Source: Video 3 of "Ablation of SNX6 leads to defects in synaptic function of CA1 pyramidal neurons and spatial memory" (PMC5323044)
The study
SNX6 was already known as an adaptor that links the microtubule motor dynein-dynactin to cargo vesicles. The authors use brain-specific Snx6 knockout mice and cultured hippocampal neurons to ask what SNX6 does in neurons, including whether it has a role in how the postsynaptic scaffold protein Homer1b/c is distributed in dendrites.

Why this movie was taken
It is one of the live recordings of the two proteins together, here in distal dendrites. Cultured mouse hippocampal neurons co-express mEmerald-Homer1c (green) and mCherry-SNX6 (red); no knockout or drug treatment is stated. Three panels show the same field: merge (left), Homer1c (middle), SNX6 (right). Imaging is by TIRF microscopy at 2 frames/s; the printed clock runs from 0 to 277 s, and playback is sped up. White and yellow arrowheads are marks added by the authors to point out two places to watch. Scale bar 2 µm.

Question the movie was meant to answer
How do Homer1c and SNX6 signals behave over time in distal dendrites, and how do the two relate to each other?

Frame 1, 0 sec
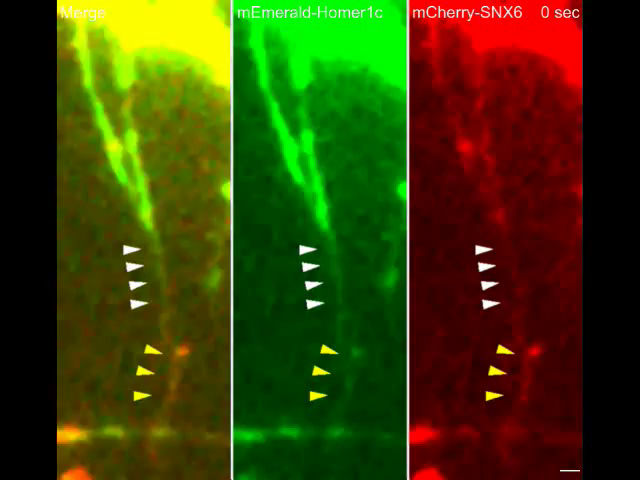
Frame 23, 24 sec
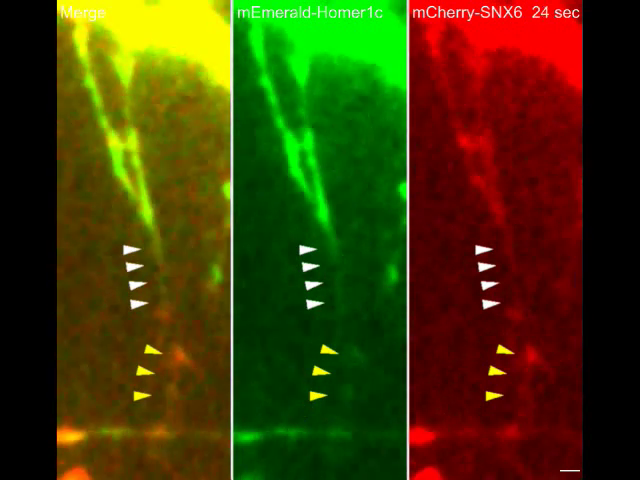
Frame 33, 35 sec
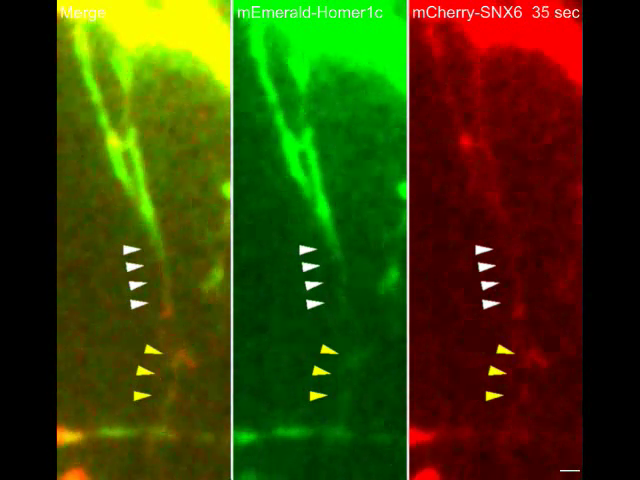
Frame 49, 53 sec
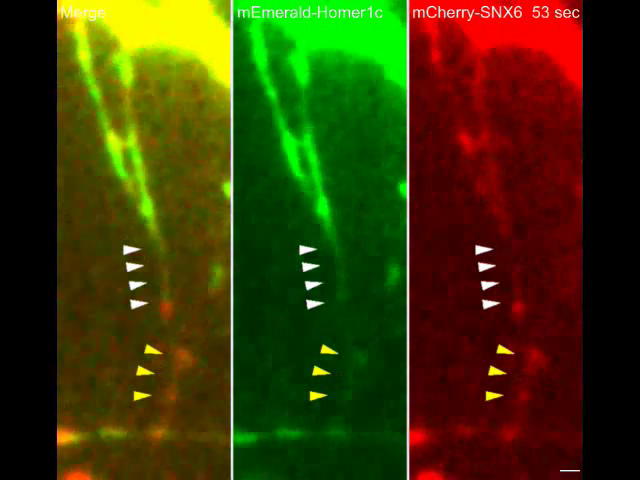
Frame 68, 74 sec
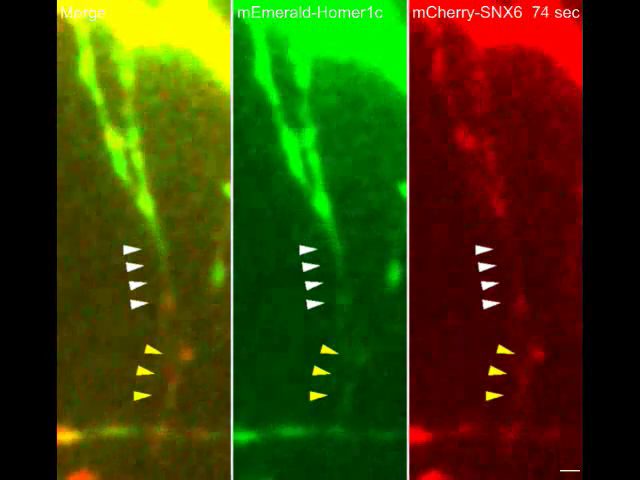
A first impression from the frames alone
The Homer1c thread shortens with an SNX6 structure at its tip, inside a process that still contains SNX6. Seen: the faint Homer1c thread ends close to the SNX6 structure from the early frames. Thread end and SNX6 then move somaward together until both lie by the first white arrowhead, roughly halving the distance from thread end to proximal bead. Faint SNX6 still marks the process farther out, so the dendrite has not simply withdrawn. Known: Homer1b/c binds IP3 receptors and metabotropic glutamate receptors and links to Shank, so a Homer1c strand could follow an internal membrane or scaffold. Inference: the moving unit may be a retracting internal element, such as an ER tubule or a cytoskeleton-bound Homer1c domain, with an SNX6 endosome tethered at its tip. That differs from a free vesicle carrying Homer1c. The thread may also simply mark where diffuse Homer1c becomes too dim to see.

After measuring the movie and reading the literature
Homer1c thread shortens behind a moving SNX6 spot
In one thin nerve-cell branch, a faint strand of the synaptic scaffold protein Homer1c shortens by about half toward the cell body with an SNX6 spot at its end; whether the branch itself, something inside it, or a vesicle is moving was not tested.

No mechanism can be settled here: no volume, membrane or ER marker was imaged in this branch, and the event is a single one (1 branch; 0 of 4 other movies opened, two of them only viewed at a few frames).

What is seen is firm. A Homer1c thread runs from the bright end of the dendrite to an SNX6 spot. Over 277 s the spot moves about 7 um toward the cell body and the thread end goes with it, level with the spot's outer edge. The dendrite end moves only 2.5 um, so the thread shortens from about 8.8 to 4.3 um. The first reader's description, including the halving, is right.

Fading alone does not explain it: from about 170 s the thread end becomes a brighter, sharp Homer1c bead. The field drifts unevenly and my drift estimates disagree, from about zero to 3 um depending on landmark and method, so the relative distance is the safer number. Coupling is also weaker than it looks: the 0.98 correlation falls to 0.50 after removing the shared trend, and the edge search was centred on the SNX6 position.

Beyond the tip, faint SNX6 and fainter Homer1c persist above the null in 20 of 20 time blocks of this branch. The tip is a border between a Homer1c-rich part and an SNX6-richer part. The lower SNX6 strand also shortens late in the movie.

In Video 4, a spot with SNX6 and Homer1b runs through a dendrite whose remaining signal is unchanged. In Video 13 a moving Homer1c spot has no matching volume-marker track, though that trace is noisy.

I favour slow retraction of a thin process or most of its contents, at about 45%. The direction, tip bead and movement of the host dendrite fit. Against it stand the distal residue, the change of ratio at the tip and the MAP2-stained process after fixation. These fit an internal element retracting in a stable dendrite just as well, though the MAP2 image is saturated and may show neighbours. The authors' vesicle reading also remains possible: the speed of 27 nm/s is far below their mean of 416 nm/s, but their histogram includes such slow runs.

The paper plots this motion in Fig 6B as vesicle transport; the passages I read do not mention the shortening thread. Dendrite retraction in culture is known. The value is a caution about one example: this run may include movement of its host.

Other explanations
1. Internal element retracting inside a persistent process (ER tubule or cytoskeleton-bound Homer1c domain, SNX6 endosome at its end; the first reader's idea), about 20%. For: distal residue, ratio change, MAP2 continuity. Against: the host dendrite end also moves. Missing: ER, cytoskeleton and membrane markers. The MAP2 panel is saturated, taken after fixation, and the wide MAP2 sheet suggests neighbouring dendrites, so it cannot separate this from the leading reading.
2. SNX6/Homer1c vesicle in a stable dendrite (the authors' reading), about 20%. For: retrograde, double-labelled spot, visible in Fig 6B; slow runs exist in the histogram. Against: the Homer1c thread on the soma side is shorter after the spot passes, unlike Video 4 (1 of 1). A vesicle inside a retracting tip fits both.
3. Drift, lift-off from the TIRF field, or bleaching, about 15%. For: 0.8-3 um of field motion, inconsistent drift estimates, falling red background. Against: relative distance halves and the thread end brightens and stays sharp. Progressive lift-off is not excluded.
A transfected tip sliding along an SNX6-richer neighbour is a variant of the leading reading and also untested.

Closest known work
Nearest opened: PMC5323044 (figures and keyword passages). Same field and spot, plotted in Fig 6B as vesicle transport. Left as new: only that the Homer1c thread on the soma side shortens by about half with the spot at its end while the host dendrite end also moves, in one branch.
PMC8363002 (opened, passages only): terminal dendrites of cultured cortical neurons retract and are pruned, scored as at least 2 um lost in 12 min. Same general kind of event; no Homer1c or SNX6, and 12-min sampling.
Abstract openings only, not opened: PMC11318672 (mitochondria hitchhiking on tubular ER; precedent for rival 1), PMC7375809 (RAB-11 endosomes moving with the worm dendritic growth cone), PMC9806675 (SNX1 endosomal tubules tethered to ER, not in neurons).

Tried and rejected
The first automatic edge fit jumped to the dendrite end in early bins; replaced by a local half-height edge, which is seeded by the SNX6 position and so favours agreement. Phase correlation on the soma window read near zero and disagreed with matching, so distances are given relative to landmarks. Complete absence of Homer1c beyond the tip was rejected. Pure fading was rejected because the end brightens and stays sharp. The Video 4 per-time table is corrupted by arrowhead pixels; only its kymograph was used.

